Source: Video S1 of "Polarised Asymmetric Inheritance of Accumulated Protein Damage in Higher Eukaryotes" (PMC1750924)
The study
The authors express polyglutamine-expanded, misfolding-prone fragments of huntingtin in cultured mammalian cells, and ask how the accumulated protein is handled and whether it affects cell division. Related work in the paper uses patient tissue and Drosophila neural precursors.

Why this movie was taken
It is one of the live recordings of O23 hamster lung fibroblasts transiently transfected with EGFP-HDQ74, a huntingtin exon-1 fragment with 74 glutamines fused to EGFP. Green is the only channel and reports where this protein is; it can be diffuse through a cell or gathered into bright inclusions. Expression differs between cells, and untransfected cells are not visible. There is no DNA, centrosome or membrane marker. Single panel; confocal stacks of 14 planes (about 1 µm each) projected into one image, one every 10 min, at 37 °C. Imaging began about 16 h after transfection, but where this clip falls in the recording is not stated. No clock or scale bar is visible in the frames supplied.

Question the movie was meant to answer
How do cells expressing this protein behave over time, do they divide, and where is the fluorescent protein before, during and after any division?

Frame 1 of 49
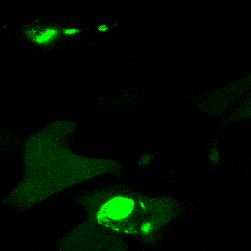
These hamster lung fibroblasts are making EGFP-HDQ74, a huntingtin exon-1 fragment whose 74 glutamines make it prone to misfold. In other work, chaperones, proteasomes and autophagy restrain such fragments. Once aggregates seed, soluble protein feeds into them, and dynein can carry small aggregates along microtubules to the centrosome, building an aggresome beside the nucleus. Division tests that arrangement: the cell rounds up, rebuilds its microtubules into a spindle and cleaves in two, so a large inclusion must be split, be inherited by one daughter, or get in the way.

Here the cells occupy different stages of this handling. The broad, spread fibroblast and several dimmer neighbours hold the fragment diffusely, with no inclusion resolved. The cell below them has concentrated much of its protein into one massive inclusion, with smaller foci and a streaky rim bordering a dim, roughly oval zone, probably the nucleus; a faint diffuse pool remains in its cytoplasm. The inclusion is saturated, so its protein content cannot be judged. Another cell carries compact deposits strung along a thin line, perhaps a narrow process or fragments of a sick cell.

The clearly outlined cells are flat and spread, as in interphase, and none is visibly rounded for mitosis. Whether the inclusion-bearing cell can still divide remains open.

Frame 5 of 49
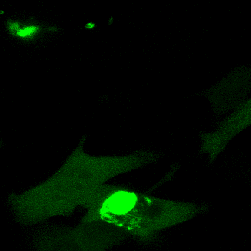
Over these 40 minutes the fibroblasts crawl and reshape, but none rounds up or divides. The spread cell shifts toward its inclusion-bearing neighbour, narrowing its trailing lobe to a spike while pushing out a broad margin and a long process. An elongated neighbour also extends a flared end. This is probably ordinary actin-driven protrusion and retraction, so EGFP-HDQ74 is not visibly halting motility here. The spread cell's fragment is nearly all diffuse, but a faint short streak stands out in its trailing half at one time point, well away from the inclusion; it could be a first small aggregate, though it is not distinct ten minutes later.

In the neighbour, the massive inclusion keeps its place and almost its size, as expected of a stable deposit, although saturation would hide growth in density. The smaller material is less fixed: the compact far focus spreads, dims and is no longer distinct by now, while the streaky rim becomes a looser mesh. Transport, dispersal or movement out of the stack could each explain this. The mesh now crosses part of the dim zone I called the nucleus, making that assignment less secure. A very dim thin process also appears beside this cell, its owner unclear.

The cell with strung deposits drifts away and one deposit fades; its uneven brightness suggests it lies partly outside the imaged depth.

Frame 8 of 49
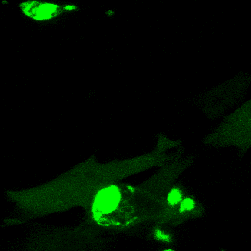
Bright HDQ74-laden bodies arrive over the far lobe of the inclusion-bearing fibroblast, more probably from elsewhere than by new aggregation inside it. Two fuzzy patches appear over the lobe and are compact and saturated ten minutes later, while another body brightens beyond the cell's lower margin and a further one at the field's edge. The lobe's diffuse pool does dim, as it would if soluble fragment were feeding seeds, but its loss is only a fraction of the light the two bodies gain, and cytoplasmic aggregation would not explain bodies outside the cell. Rounded remains of another cell settling into the imaged depth fit better, although projection and saturation make the comparison rough.

The original inclusion turns more upright, and the mesh beside it opens into an arc around the dim zone, somewhat restoring its reading as the nucleus.

The very dim process beside this cell broadens into a strip that meets it. The strip is much dimmer than the far lobe, so it probably belongs to another cell with less fragment, overlapping this one.

The cell with strung deposits now shows one large inclusion with a reticulated rim, briefly joined to a distant bead by a fine strand, favouring a narrow process over separate fragments.

Diffuse cells keep extending processes; none rounds up or divides.

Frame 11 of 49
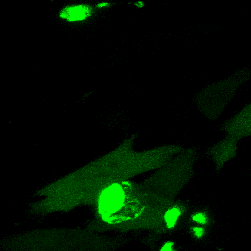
The spread fibroblast is not holding its HDQ74 entirely diffusely: a small streak stands out in its cytoplasm at the next two time points, clear of the inclusion-bearing cell, and is barely distinct by now. It travels with the cell as the cell moves past the inclusion, together with a dark spot that may be a nucleolus, so it is probably a small aggregate belonging to this cell, although its formation was not seen.

The bright bodies near the inclusion-bearing fibroblast behave as passengers from elsewhere. They hold their places until the final step, when they shift together by a similar distance, including the one beyond the cell margin, while the cell's massive inclusion barely moves. One also separates into two beads outside the visible cytoplasm. Fragments of another cell, perhaps dying and loosely attached, fit well.

The original inclusion and its mesh persist as a unit, suggesting mechanical linkage. The strands grow brighter and again cross the dim zone, so the nucleus remains unplaced. This cell draws in its far lobe, while the dim strip beside it spreads into a broad wedge, increasingly distinct as another, overlapping cell.

The cell with strung deposits travels with its beads in tow, supporting physical connection, as its reticulated rim becomes compact. Diffuse cells stay motile: the spread fibroblast retracts its trailing end, while a neighbour sends out a fine process and then a broader lobe. None rounds up or divides.

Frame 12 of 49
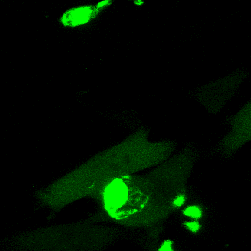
The spread fibroblast's small HDQ74 streak is distinct again and lies closer to the inclusion-bearing cell, having advanced with its own cell body. That favours an aggregate carried along in the spread cell, rather than material shed by the inclusion it is approaching. The cell meanwhile pulls in its forked trailing end and broadens its upper protrusion.

The inclusion-bearing fibroblast carries its massive deposit and the attached mesh as one unit: both shift the same way by a similar distance, with the arc keeping its shape. This supports mechanical linkage, perhaps through a shared cytoskeletal cage or the structure enclosed by the arc, although whole-cell movement would look the same.

The nearby bright bodies no longer keep formation. The two beads move together, but the one nearest the cell shrinks and shifts in a different direction, ending at or just outside its margin. That fits loosely held material from elsewhere, though identities across ten minutes are uncertain.

In the distant cell, the rim I called compact reopens into strands, so that compaction was temporary or a matter of viewing angle, and a bright neck again joins the nearer bead. Another diffuse cell withdraws its lobe. None rounds up or divides.

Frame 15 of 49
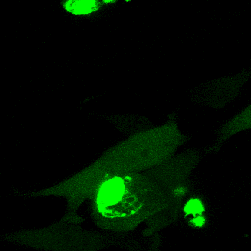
The spread fibroblast's small HDQ74 streak reaches the top edge of the massive inclusion and is lost in its glare or only just distinguishable there. Its path has been smooth and follows the advancing cell, so it is probably being carried over the neighbour's inclusion in projection rather than fusing with it; the two cells overlap, and the stack is flattened into one image. The cell draws its tail into a spike while a thin side branch still reaches toward the cell below. A small dark spot moving with it may be a nucleolus.

The inclusion-bearing fibroblast is still crawling and reshaping with its deposit aboard. The inclusion and its mesh shift and tilt together while the cytoplasm beside them bulges in the same direction and a notch opens in the lower margin. Whole-cell movement therefore probably contributes to the displacement I noted earlier. The mesh now resolves into small loops, and a focus on the inclusion's shoulder looks ring-like, perhaps because protein coats or is squeezed between vesicles or other organelles; without a membrane marker this is a guess.

The two outside beads nearly vanish and then return at full brightness within ten minutes, as the third deposit fades. That is too reversible for degradation and regrowth, and suggests loose material moving through the imaged depth. No cell rounds up or divides; the distant cell is leaving the field, beads in tow.

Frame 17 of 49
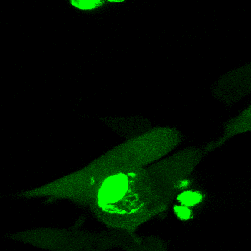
The fibroblasts are still remodelling their edges as interphase cells do, with no sign of mitosis. The spread cell withdraws its side branch to a stub and smooths its ragged upper end into a blunt lobe, but stays elongated, so this is local retraction rather than mitotic rounding. The dark spot I suggested was a nucleolus is no longer distinct, leaving that reading unsupported.

A small HDQ74 focus re-emerges just off the inclusion's edge, within the spread cell's outline. It continues the path of the streak that passed over the inclusion, now moving back the way it came, so it is probably the same aggregate, still separate after the close overlap. It looks brighter and more compact than before, which may mean growth or a better position in the stack.

The inclusion-bearing fibroblast pulls in cytoplasm beside its notch and draws its lower margin into a point, with a thin process reaching toward the cell below. Its inclusion and arc move only slightly, so the deposit stays put while the cell edge reshapes. The inner loops and shoulder ring collapse into less open forms, consistent with a deformable scaffold.

The outside beads pivot around each other while the third deposit brightens and fades again, further favouring loose material.

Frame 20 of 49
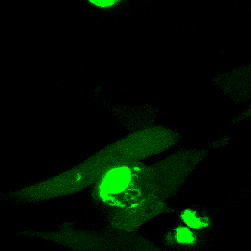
The small HDQ74 focus now lies in the spread fibroblast's cytoplasm clear of the overlap, which settles its owner: this cell holds a small aggregate alongside its diffuse pool. The focus moves steadily away from the inclusion, which shifts slightly the other way, so the two did not fuse when they overlapped in projection. Its outline is a little larger than when it re-emerged, as a young aggregate still taking up soluble fragment might be, though orientation also matters at this size. The cell broadens the end I called its tail into a blunt, advancing margin, while its upper end makes only a brief bud, suggesting a shift in protrusive activity.

The inclusion-bearing fibroblast retracts its lower margin while inclusion and mesh persist together. A brightness step beside the inclusion again marks where the dim wedge-shaped cell overlaps it.

The outside beads jump away as a pair, again fitting loosely attached material. No cell divides or rounds up for mitosis.

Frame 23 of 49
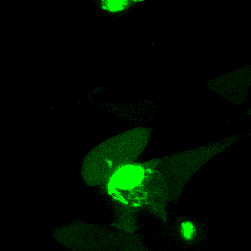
The spread fibroblast has abruptly given up its elongated shape and is probably entering mitosis. It stayed stretched out for about 20 minutes, then within the last 10 its outline nearly halved in area as the long, previously advancing end collapsed into a blunt edge and the opposite end also drew in. Fibroblasts release most adhesions as they round up for division, which explains a symmetrical collapse better than ordinary tail retraction. The cell is still oval and there is no DNA marker, so retraction under actomyosin tension alone remains possible. Its small HDQ74 focus first drifted farther out, then was swept back whole with the retracting cytoplasm.

The inclusion-bearing fibroblast also contracts in that last step: its lower margin is scooped into two narrow legs, as when an edge pulls in between remaining attachments. The inclusion and mesh shift and tilt together, still connected. The dim wedge-shaped cell instead extends a long process, and the brightness step at its border sharpens, confirming that it is a separate, overlapping cell. No division is visible.

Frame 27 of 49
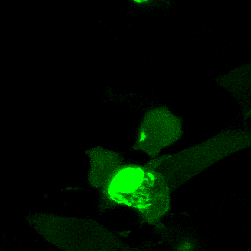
The spread fibroblast has probably divided, and one daughter has kept the whole small HDQ74 focus. The mother drew into a broader oval over ten minutes, with the focus as a short streak near its middle. By the next time point, ten minutes later, a compact, nearly circular cell lay farther away with the focus at its edge, and a smaller diffuse lobe stood near the mother's other end. A thin arm then briefly reached from the lobe to the round cell, as a cleavage bridge might, and both spread again, as daughters do after cytokinesis. No furrow was caught, and the ragged lobe could instead be previously hidden cytoplasm of the inclusion-bearing cell. If it is a daughter, diffuse fragment went to both cells, while the visible aggregate went to one, intact and little changed in size.

The inclusion-bearing fibroblast withdraws its two legs, leaving thin remnants, and gathers into a smoother, brighter lobe beside the mesh. Its massive inclusion stays undivided. A clear border separates it from the dim, now elongated neighbour that overlaps it.

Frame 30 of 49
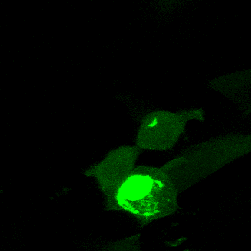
The case for division strengthens: the ragged lobe beside the inclusion-bearing fibroblast behaves as a cell of its own and is probably the aggregate-free daughter. It rounds into a smooth, compact body for about 20 minutes, then stretches out, sending one point outward and another to meet, or nearly meet, its presumed sister. The two are similarly bright, as expected if soluble HDQ74 was shared at cytokinesis. Whether their contact is a leftover bridge or a new touch cannot be told.

The other daughter keeps the only visible focus, which moves from its margin to the side away from its sister and bends without breaking. It may ride with the centrosome or simply turn with the cytoplasm. In the last ten minutes this daughter extends a blunt process, so the aggregate does not visibly block respreading.

The inclusion-bearing fibroblast loses its bright lower lobe and becomes a broader, dimmer disc, suggesting flattening rather than mitotic rounding. Its inclusion and arc stay joined, and it does not divide.

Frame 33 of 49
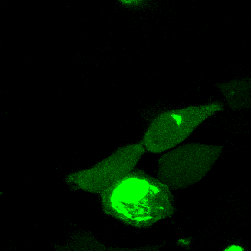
The presumed daughters are returning to a spread, fibroblast-like form, pulling out in opposite directions along a shared line. Over 30 minutes each changes from a compact body to a spindle with an outward process, yet a narrow neck still joins or nearly joins them. This near-mirror arrangement, with similar diffuse fluorescence, strengthens the sister reading and makes a leftover intercellular bridge more likely than a chance touch, though no marker shows a midbody.

Only one sister carries the visible HDQ74 focus. It shifts along the cell's flank toward the base of the new process and turns from a bent streak into a wedge, its outline growing by roughly four-fifths. Growth by uptake of soluble fragment is the simplest reading; in yeast, huntingtin inclusions enlarge by collision with small particles from the cytoplasm (PMC8368079). Rotation contributes to the changing shape, and the whole cell is somewhat brighter by now, so part of the increase is uncertain.

In the last ten minutes, the elongated neighbour pulls back into a leaf shape, and the inclusion-bearing fibroblast draws in its corners and becomes rounder. Either could be retracting or starting mitotic rounding. The massive inclusion stays whole and attached to its mesh; a small separate focus becomes clearer in the cytoplasm.

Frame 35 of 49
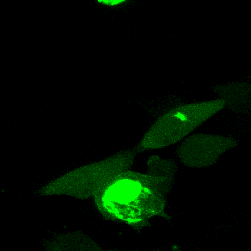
The elongated neighbour has probably divided, its diffuse HDQ74 passing to both daughters. Within ten minutes its leaf shape became a smooth, round body with a small bulge at one margin, making mitotic rounding the better reading of its earlier retraction. Ten minutes later a smaller body with a pointed process lies farther out, while a similarly dim lobe with a rounded bud appears beside the inclusion-bearing fibroblast, where the field had been empty. Body and lobe together hold about as much fluorescence as the round cell did, and the lobe is less than half as bright as the inclusion-bearing cell's cytoplasm, so a protrusion from that cell is the weaker explanation. Cortical blebbing is common during cytokinesis, but no furrow was caught. No aggregate is visible in this pair.

The inclusion-bearing fibroblast instead grows angular, pulling out pointed corners, so its rounding was not mitotic entry. Its inclusion and mesh stay together.

The earlier sisters keep elongating apart while their neck thins and dims, as a remnant bridge or parting contact might. The focus goes from wedge to curved streak to short bar without gaining outline area, so over these 20 minutes rotation or deformation dominates what is seen.

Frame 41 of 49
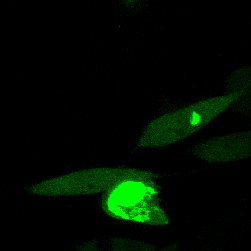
The first pair of sisters is probably still joined by a remnant of cytokinesis. As they settle into spindle shapes and the lower one slides along the inclusion-bearing fibroblast, their neck stretches into a fine thread within about 30 minutes, then fades without clearly snapping. That favours a drawn-out bridge, although a retraction fibre would look similar. The HDQ74 focus stays whole in one sister, crossing toward the opposite flank and turning from bar to crescent to compact wedge. Its outline gains about half in area while the diffuse signal around it does not brighten, so it is probably growing as well as turning.

The second division remains probable but unfinished in view: the budded lobe shrinks and disappears within 30 minutes instead of respreading. A faint thread then runs from the elongated neighbour to the place where the lobe was lost, as expected if that daughter slipped into the overlap while still attached. A retracted protrusion remains possible.

The inclusion-bearing fibroblast withdraws its pointed corners, then pushes out a new one, where a small ring-like body that had drifted up from outside comes to rest against its margin. Its mesh packs more tightly beside the intact inclusion, and it still has not divided.

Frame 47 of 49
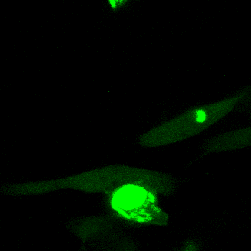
The first pair of sisters now behave as separate, motile interphase cells, with the visible HDQ74 aggregate still confined to one. The aggregate-free sister sends a long process away along its axis, while the other stays spindle-shaped and its focus changes from a wedge to a rounded, notched body. Its outline is only slightly larger than an hour ago, so rounding up is the main change; it has not visibly split or dispersed more than three and a half hours after the probable division.

A faint thread still ran between these sisters for about 40 minutes before vanishing. A second thread from the elongated neighbour reached the tapered end beside the inclusion, strengthening my idea that its missing daughter slipped into this overlap. Both may have broken, but diffuse cells dim and blur as the threads fade, so a shift in imaged depth could hide them.

The inclusion-bearing fibroblast carries a small ring-like bead at the tip of its corner, probably the outside body that had settled there rather than a new bud, and the bead is lost as the corner draws in. Its massive inclusion and mesh stay together, and it has not divided.

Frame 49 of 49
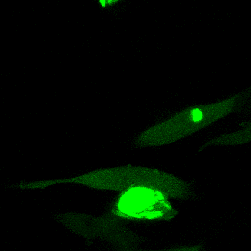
The aggregate-free sister is reversing its outgrowth. Within 20 minutes its long process drains to a narrow neck with a small flattened end, the tip pulls back, and its body and opposite end shift the other way, probably by traction at that end and contraction behind. Its sibling still holds the only visible HDQ74 focus of the pair, now larger and with a shallower notch. The cells have also come back into sharper view, which may exaggerate this last gain, but it continues the earlier enlargement.

The thread from the elongated neighbour persists for ten minutes, then only a short hooked tail remains. Diffuse cells look sharper by then, so this is probably real detachment or withdrawal rather than lost focus. It could have been a late bridge or a retraction fibre, so that second division is probable rather than proven.

The inclusion-bearing fibroblast draws in its corner while its mesh closes against the inclusion, and both shift together. It ends undivided, but one such cell cannot show that large inclusions block mitosis. The first division, probable although its furrow was missed, shows a small aggregate inherited whole by one daughter.

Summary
These fibroblasts handle EGFP-HDQ74 in different ways: some hold it diffusely, one carries a small aggregate, and one holds a massive inclusion bordered by a mesh. Aggregates persist as discrete bodies, while diffuse protein follows cytoplasm as cells crawl or divide. The spread fibroblast looks diffuse at first; a faint streak shows in it at 30 min and again from 1 h 20 min. The streak rides with the cell, crosses over the neighbour's inclusion in projection, and moves off again as a separate focus. The cell collapses to an oval at 3 h 40 min and is replaced by two bodies between 3 h 50 min and 4 h. By 5 h 20 min the presumed sisters lie end to end, respreading, with similar diffuse signal but one focus between them. At 8 h they are separate and the focus, now larger and rounded, remains in one. The dim elongated neighbour rounds around 5 h 30 min and probably divides, without an aggregate. The inclusion-bearing cell moves, contracts and respreads without dividing; its mesh ends closed against the inclusion. Why the aggregate went to one side cannot be seen.

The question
Largely. Expressing cells stay motile, and at least one very probably divides. Before division its HDQ74 is mostly diffuse with one small focus (frames 9–24). Between frames 24 and 25 the mother is replaced by two bodies, but no furrow was caught and nothing marks DNA. Afterwards diffuse protein is in both presumed daughters, while the visible aggregate is whole in one (frames 25–49, clearest at 33 and 49). From collapse to two bodies takes about 20–30 min, much as in the paper's recording of an aggregate-free cell, so this small aggregate did not visibly slow division. A second division at frames 33–35 is probable: two bodies together hold the fluorescence of the round cell, but one is then lost in the overlap. The massive-inclusion cell does not divide in 8 h, but one cell without a cell-cycle marker cannot show that inclusions prevent division. Inheritance bias toward a particular daughter cannot be judged.

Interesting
1. The inherited focus enlarges from a short streak to a rounded body (frames 23, 33, 49), its outline gaining about fourfold from division to the end while cytoplasmic signal does not rise overall. Continued uptake of soluble HDQ74 is likely, with turning adding to the shape changes; saturation hides its true content. The aggregate-free sister usually stays slightly brighter, which would fit depletion of the soluble pool but could be thickness. Unsaturated volumetric imaging of both sisters, with photoactivated soluble HDQ74, would test it.

2. The massive inclusion and its looped mesh move together, then the mesh closes in (frames 12, 33, 49). Linkage is fairly secure. Vimentin cages surround aggresomes of other proteins (PMC5144149), but a cage here, or protein squeezed between organelles, is a guess. Vimentin, tubulin and lysosome markers, correlative electron microscopy and microtubule depolymerisation could distinguish these.

3. A neck, then a thread, seems to join the sisters from about 4 h 40 min to 7 h 20 min. It could be a normal cytokinetic bridge or a retraction fibre. Sisters of an aggregate-free cell in the paper's other recording also stay in contact for about two hours, so there is no reason here to think the aggregate delays abscission. Midbody and membrane markers, with short-polyglutamine controls and photobleaching of one sister, would test identity, timing and exchange.

